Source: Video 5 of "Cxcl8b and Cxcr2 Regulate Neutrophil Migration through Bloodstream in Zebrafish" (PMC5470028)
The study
The authors injure the tails of living, anaesthetised zebrafish embryos (about 56-58 h post fertilisation), either mildly (fin only) or severely (caudal fin transection including a little muscle), and test what the chemokines Cxcl8a and Cxcl8b and the receptor Cxcr2 do in neutrophil movement.

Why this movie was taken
It belongs to the severe-damage Cxcr2 experiment, in which circulating neutrophils were counted in the vein from 5 min movies. Tg(BACmpx:GFP)i114 embryo; neutrophils are green, vessels are not labelled. If Video 5, the embryo was kept in 5 µM SB225002 (Cxcr2 inhibitor, 1% DMSO) from 30 min before injury. Single panel, zoom of the caudal vein region. Printed clock runs from 00:00:00 to 00:04:55, 58 frames, about 5 s apart. Time after injury and scale not given.

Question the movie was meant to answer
After severe tail damage with Cxcr2 inhibited, do neutrophils travel in the bloodstream, and how many pass?

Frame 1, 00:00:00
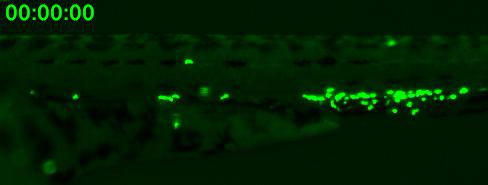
The system is the neutrophil supply of a two-day-old zebrafish embryo. Its main store at this age is the caudal haematopoietic tissue, a niche behind the end of the yolk extension, between the caudal artery and vein. From other work, Cxcl12-Cxcr4 signalling holds neutrophils in this niche (PMC6684839), while in mammalian marrow Cxcr2, which senses Cxcl8, opposes that hold and favours release (PMC12727938). Freed cells can crawl through tissue to a wound or enter the vein, where blood carries them toward the heart. The experiment asks whether severe tail damage still puts neutrophils into the blood when Cxcr2 is blocked, if this is indeed the SB225002-treated embryo.

At the start, the niche still holds a large reserve: mpx:GFP-positive neutrophils crowd it, many touching, some rounded and others elongated. Only a few lie further forward, mostly along the axial vessels above the yolk extension. Two of these forward cells, one at vessel level and one over the yolk extension, look diffuse, probably because they lie out of focus. More dorsally there are two isolated cells, one at mid-trunk and a blurred one at the dorsal edge above the niche, about where the dorsal longitudinal vessel runs. Since vessels are unlabelled, only displacement can separate circulating neutrophils from those resting on vessel walls or in tissue.

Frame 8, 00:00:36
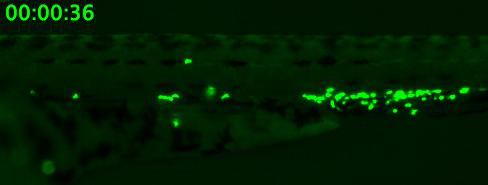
One neutrophil is probably being delivered into the caudal vein and then moved along it, while the rest of the reserve stays put. The blurred cell at the dorsal edge of the trunk is gone by 5 s, too fast for crawling. In that same interval an extra bright body appears on the ventral side of the large niche cluster, at the same level along the body axis. A single cell carried down an intersegmental vein would explain both, although the transit itself is not seen and a cell already in the cluster could have come forward instead.

Over the next 25 s this body slides headward and ventrally by only a cell length or so, as a neutrophil rolling on or briefly held by the vein wall would. By 36 s the cluster has lost about one cell's worth of signal, and a new patch lies some two cell lengths further headward along the niche's ventral side, so blood flow has probably pulled the cell free.

Nearly all other niche cells keep their neighbours and positions, as expected if retention dominates. The diffuse cell above the yolk extension drifts tailward by only about a cell length, far too slowly for free circulation; it is crawling or changing depth. No cell has yet passed through the vein above the yolk extension.

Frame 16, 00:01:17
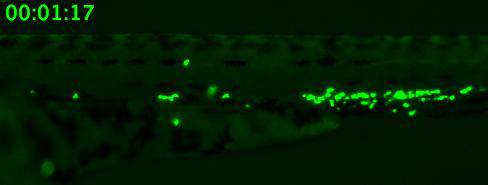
The first neutrophil to travel in the blood leaves the niche by way of the vein. At 00:41 it lies as a short streak along the niche's ventral side, further headward than at 00:36. It is then hard to separate from the headmost niche cells for some 20 s, probably slowed or held there. At 01:07 a faint streak about four cell lengths long comes out in front of the niche, above the tail end of the yolk extension, and at 01:17 a faint body lies much further headward. Streaking within one exposure and jumps of several cell lengths fit transport by venous flow, not crawling.

A different small neutrophil lies at the same vein level above the yolk extension. A very faint signal creeps headward to this place from further tailward, by perhaps two cell lengths in the first minute, and from about 01:02 the cell brightens and edges headward. That pace fits a crawling cell rising into focus rather than an arrival in the blood.

Elsewhere retention holds: the caudal haematopoietic tissue keeps almost all its neutrophils. Cells along its ventral edge shift by less than a cell length, mostly headward, and the tailmost cell lengthens, so actin-driven motility persists without mass release.

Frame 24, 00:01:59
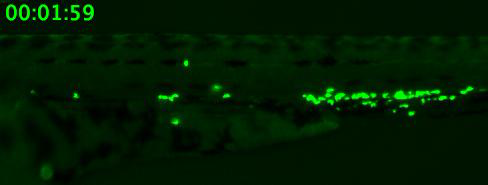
The blood-borne neutrophil now crosses the vein above the yolk extension. It shows as a faint, drawn-out body at 01:23, 01:28 and 01:33, each time further headward, advancing about six cell lengths per 5 s, tens of times faster than any crawling cell here. It is much dimmer than in the niche, probably because the vein lies deeper at this level, and by 01:38 it can no longer be followed reliably as it nears the head end of the view. Venous flow is therefore running and at least one neutrophil is riding it.

The other neutrophils only crawl or stay. The diffuse neutrophil above the yolk extension draws in its ventral, headward part and gathers into a compact body less than a cell length further tailward and dorsal. A rear that retracts while the body advances over some 40 s fits actomyosin-driven migration, although some of the change may be depth. Its heading is toward the wound, but one short path cannot show chemotaxis. The isolated dorsal neutrophil rounds up without travelling.

The small neutrophil at vein level dims gradually almost in place, with a slight tailward shift, so it changed depth and was not swept along as the passenger went by. Within the niche, cells make only small shape changes and ventral-edge shifts.

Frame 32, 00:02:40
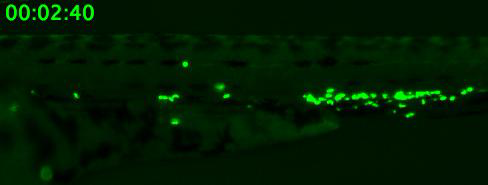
Neutrophils crawl within or near their places, and no second cell follows the earlier passenger into the blood. On the ventral side of the caudal haematopoietic tissue, the lowest bright cell stretches over about 20 s and edges headward and ventrally, while the neighbouring ventral pair shifts slightly tailward, less than a cell length. Opposite headings at this pace argue against shared drag by venous flow and fit independent actin-driven movement inside the niche: the cells are motile but remain retained.

The diffuse neutrophil above the yolk extension advances tailward by roughly another half cell length, strengthening the crawling reading, although its direction alone does not show wound guidance.

The small neutrophil at vein level is still faintly present, brightening a little and inching headward, so the flow that carried the passenger past has not detached it; it is firmly attached or lies outside the vein. A new blurred signal brightens gradually over the yolk, near the head end of the view, from about 02:04 to 02:14; a cell rising toward focus is likelier than one arriving in fast flow. Sparse traffic is compatible with Cxcr2 block, but this movie alone cannot show the cause.

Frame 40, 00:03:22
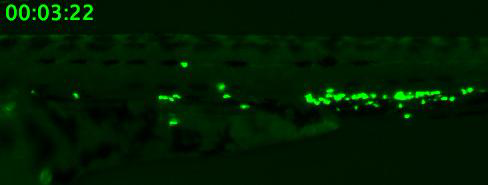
Neutrophils go on crawling while the caudal haematopoietic tissue keeps its reserve. The clearest mover is the small neutrophil at vein level above the yolk extension: it brightens steadily, lengthens along the body axis and advances headward by nearly a cell length in 40 s. Steady progress with elongation fits actin-driven crawling while it rises into focus. It may be following the vein wall; the neutrophil carried by blood covered several times this distance in one interval. Its heading, away from the wound, is opposite to the slight tailward creep of the diffuse neutrophil, so these cells show no shared wound-directed bias.

Below the niche, the stretched ventral neutrophil withdraws its tailward end and compacts slightly headward, completing the extension and retraction expected of amoeboid movement. The rounded dorsal cell only begins to lose its round outline at the end. The blurred cell over the yolk shifts gradually headward, again too slowly for free flow.

No further venous passage appears, although fast cells could fall between frames.

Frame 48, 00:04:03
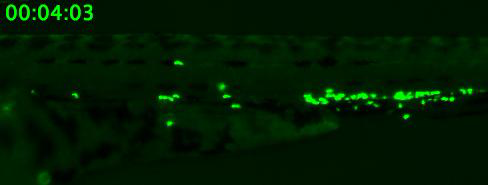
Three scattered neutrophils outside the niche are crawling headward, each in its own way, while the caudal haematopoietic tissue keeps its reserve. The small neutrophil above the yolk extension completes a clear amoeboid cycle: it stretches until a bright front body trails a thin, beaded rear, then draws that rear in, gaining about another cell length. This fits actin-driven advance at the front and myosin-driven retraction of the uropod, and confirms crawling rather than rolling in blood.

The dorsal neutrophil, round for minutes, polarises within about 15 s and then glides headward by roughly half a cell length or more, so it was probably pausing between runs. The neutrophil over the yolk extension compacts and shifts slightly headward.

Nearby cells hold still, which rules out embryo drift. All three move away from the wound, so motility persists without visible wound guidance here; whether Cxcr2 block explains that cannot be judged without the control. No neutrophil is seen passing through the vein.

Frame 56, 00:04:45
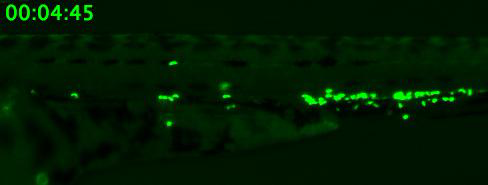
The scattered neutrophils keep crawling while the caudal haematopoietic tissue holds its reserve. The small neutrophil above the yolk extension, compact after its last retraction, begins another cycle: over about 30 s it pushes a thin process headward and ventrally, and its body dims into two linked beads. Cytoplasm probably flows into the process as the cell squeezes through a narrow space or turns to a deeper plane; moving out of focus alone would also dim it, but would hardly create a directed extension.

The dorsal neutrophil glides steadily headward by about two-thirds of a cell length, keeping its polarity, so its earlier burst was the start of a sustained run. The diffuse neutrophil drifts slightly tailward and blurs further, so depth change may contribute to its apparent movement.

At the niche, the headmost cells extend slightly forward without detaching, and a faint signal gradually emerges ventrally, likely a cell nearing focus. No neutrophil clearly passes through the vein, which is compatible with Cxcr2 block but not proof of it.

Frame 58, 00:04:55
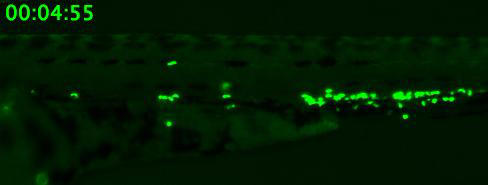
The caudal haematopoietic tissue still holds most of its neutrophil reserve, and no cell visibly leaves it or passes through the vein in these last 10 s. The dorsal neutrophil still creeps headward by a small fraction of a cell length with its long shape intact, in keeping with a continuing crawl. The diffuse neutrophil edges slightly tailward. The small beaded neutrophil above the yolk extension shows no clear further advance, so its latest extension has not yet become a completed step.

Over five minutes, neutrophils stay motile but mostly retained or locally crawling, and one clearly travels in the blood: it left the niche's ventral side after about 00:31 and crossed above the yolk extension between 01:07 and 01:33. Circulation is therefore running and entry into it is possible but rare, with no second passenger seen in the following three minutes. Such sparse traffic would fit Cxcr2 normally promoting release into blood, with Cxcl12-Cxcr4 retention probably prevailing when it is blocked. However, 5 s sampling can miss fast or deep cells, and one embryo cannot assign the cause.

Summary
The caudal haematopoietic tissue stores neutrophils at this age. In other work, Cxcl12-Cxcr4 retains them (PMC6684839) while Cxcr2 signalling favours release from mammalian marrow (PMC12727938), after which they can enter blood or crawl through tissue. Here the niche stayed crowded from 00:00:00 to 00:04:55, with most cells keeping their neighbours.

One neutrophil travelled in the blood. A cell at the dorsal edge of the trunk vanished within 5 s as an extra body appeared below it, on the ventral side of the niche; probably an intersegmental vein carried it down. It slid slowly for about 25 s, moved on along the niche's ventral side by 00:36 and 00:41, was hard to see among the headmost niche cells, then emerged as a streak at 01:07 and crossed above the yolk extension at 01:17 to 01:33, about six cell lengths per 5 s. This stop-and-go course suggests holding or rolling in the niche's vein, then free flow.

Crawling dominated otherwise. The diffuse neutrophil above the yolk extension crept tailward, with depth change perhaps contributing. The small neutrophil at vein level, clear from about 01:02, advanced headward from about 02:40 by stretching and retracting. The dorsal neutrophil rounded up, then polarised and, by about 04:00, glided headward. Ventral niche cells extended and compacted without joining the flow. Motility persisted while mobilisation was sparse, which is compatible with Cxcr2 block, if this is the treated embryo.

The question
Yes, neutrophils can still travel in the bloodstream here, and I count one passage through the vein in five minutes, between 01:07 and 01:33. The study's own annotated copy of this sequence marks the same single cell, from 00:00 to 01:43. I am confident of the passage above the yolk extension, and less so that its source was the dorsal cell. One is a minimum: the passenger was faint over the yolk extension, and a deep or fast cell could be missed at 5 s sampling. A companion movie of another embryo with the same framing, probably the untreated one, has six arrow-marked cells in about five minutes. The contrast suggests reduced traffic here, but treatment identities are inferred and one embryo per condition cannot show that Cxcr2 inhibition caused it. In other work, circulating neutrophils are almost absent from uninjured larvae and increase after tail transection (PMC7604347).

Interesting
1. Three scattered neutrophils (dorsal, small, and over the yolk extension) moved headward, away from the wound, while the diffuse one crept tailward. They may be patrolling or beyond the wound signal's reach. I am confident of the headings, but not of the cause. Tracking many cells in uninjured, injured and inhibited embryos would test for directional bias.

2. The dorsal neutrophil stayed rounded for minutes (02:40), then polarised within about 15 s and ran (04:03, 04:55). This suggests a switch between pausing and running. I am fairly confident of the sequence, but it is one cell. Imaging F-actin or PI3K reporters over longer periods could show what triggers it.

3. The tailmost niche neutrophil looked single at 00:00, long at 01:17 and like two bodies from 02:40. Two overlapping cells probably separated; a stretched cell or division is possible. My confidence is low. Confocal stacks with nuclear and membrane labels would decide.

